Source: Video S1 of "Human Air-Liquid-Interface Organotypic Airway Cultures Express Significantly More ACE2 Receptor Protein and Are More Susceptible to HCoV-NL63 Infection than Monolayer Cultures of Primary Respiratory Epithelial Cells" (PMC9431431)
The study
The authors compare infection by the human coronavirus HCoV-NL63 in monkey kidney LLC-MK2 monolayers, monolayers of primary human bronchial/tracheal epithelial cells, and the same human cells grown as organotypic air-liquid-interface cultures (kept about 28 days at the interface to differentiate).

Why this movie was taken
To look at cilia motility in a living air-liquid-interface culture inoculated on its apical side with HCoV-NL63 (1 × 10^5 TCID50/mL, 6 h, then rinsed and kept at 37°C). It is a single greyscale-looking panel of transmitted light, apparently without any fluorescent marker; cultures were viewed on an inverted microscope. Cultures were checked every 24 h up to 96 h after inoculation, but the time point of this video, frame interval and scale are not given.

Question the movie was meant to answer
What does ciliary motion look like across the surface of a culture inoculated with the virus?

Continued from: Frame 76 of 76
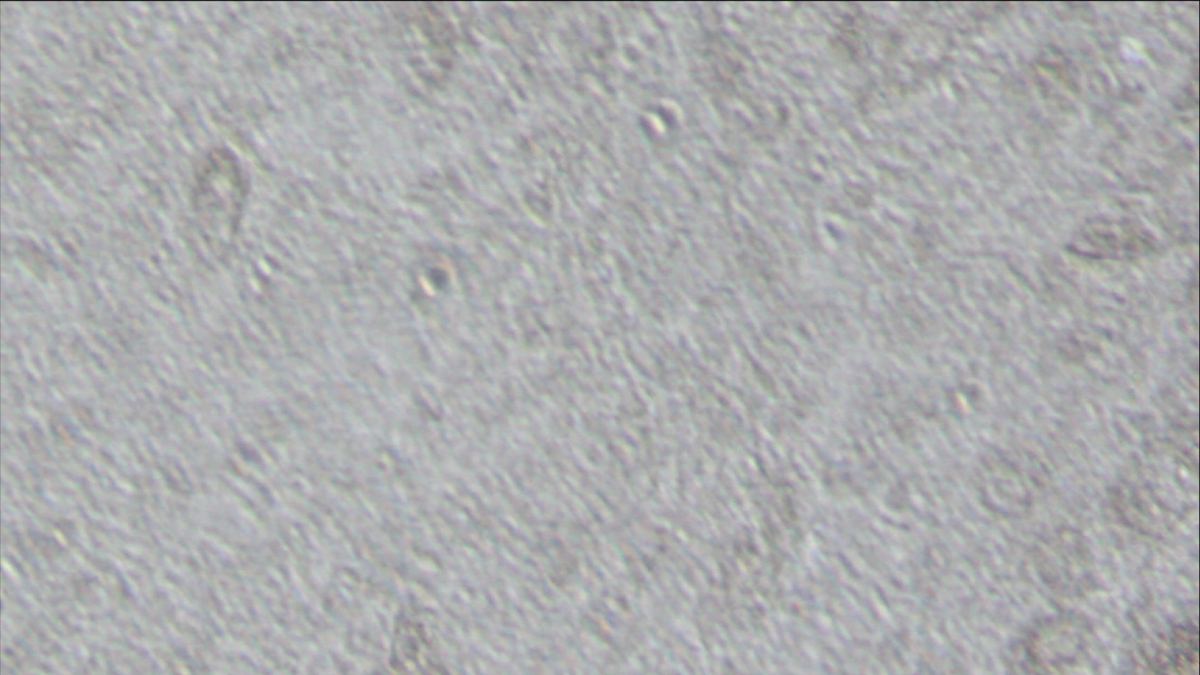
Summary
In a differentiated airway epithelium, basal cells support secretory cells, which supply mucus, and ciliated cells, whose dynein-driven cilia move it. HCoV-NL63 enters through ACE2 and infects ciliated cells [PMC12456146], so infection could weaken clearance. Here ciliated cells beat throughout frames 1 to 76, but only in a dozen or so separate, roughly cell-sized patches that together cover about 4% of the field. Each patch kept its own pace: one swung every five to six frames, its neighbour against the oval outline every seven to eight, and a few moved slowly or in occasional pulses. No patch that beat steadily stopped. Between the patches the slanted grain stayed fixed, and the refractile droplet or cell, the oval outline and the slender streaked body kept their places, so nothing was carried across the surface. The frame interval is not given and some frames repeat, so true beat rates are unknown; fast beating could also look slow. The movie does not show whether the quiet cells lost cilia, have stalled cilia, or never had any.

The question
The movie answers this in part. Across the visible surface, ciliary motion is local and patchy: scattered groups of cells beat persistently and out of step with one another, with wide quiet areas between them and almost no beating in the third of the field holding the ringed outlines. No surface transport is visible, although no clearly free particle is present to test it. The companion mock-inoculated movie, measured the same way, also shows patchy beating, over about 7% of its field. That direction would fit some loss of motility after HCoV-NL63, but one field of each is not enough, because active cilia covered anywhere from none to 70% of the surface in another set of bronchial cultures [PMC5799192]. The treatment shown is also not fully certain, and cilia outside the focal plane would be missed.

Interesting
1. The oval outline has cilia beating right against its edge yet never rocks. It is probably part of the cell layer or firmly attached to it; I am fairly sure it does not move, but unsure why. Focusing through the layer and adding apical microbeads near the patch would show whether the cilia there move fluid.

2. Some patches beat briskly while others, such as two small ones beyond the droplet, move slowly or in occasional pulses. They could be sluggish, loaded with mucus, or sampled too slowly by the camera; confidence is low. Warmed high-speed imaging before and after a mucus wash would separate these.

3. Beating and quiet cells form a patchwork. Infected cells may have lost motility while neighbours kept it, but this is a weak guess because uneven ciliation gives the same pattern. Filming several fields, then staining the same cells for acetylated tubulin, MUC5AC and viral nucleoprotein, would show whether quiet cells are infected, unciliated or secretory.

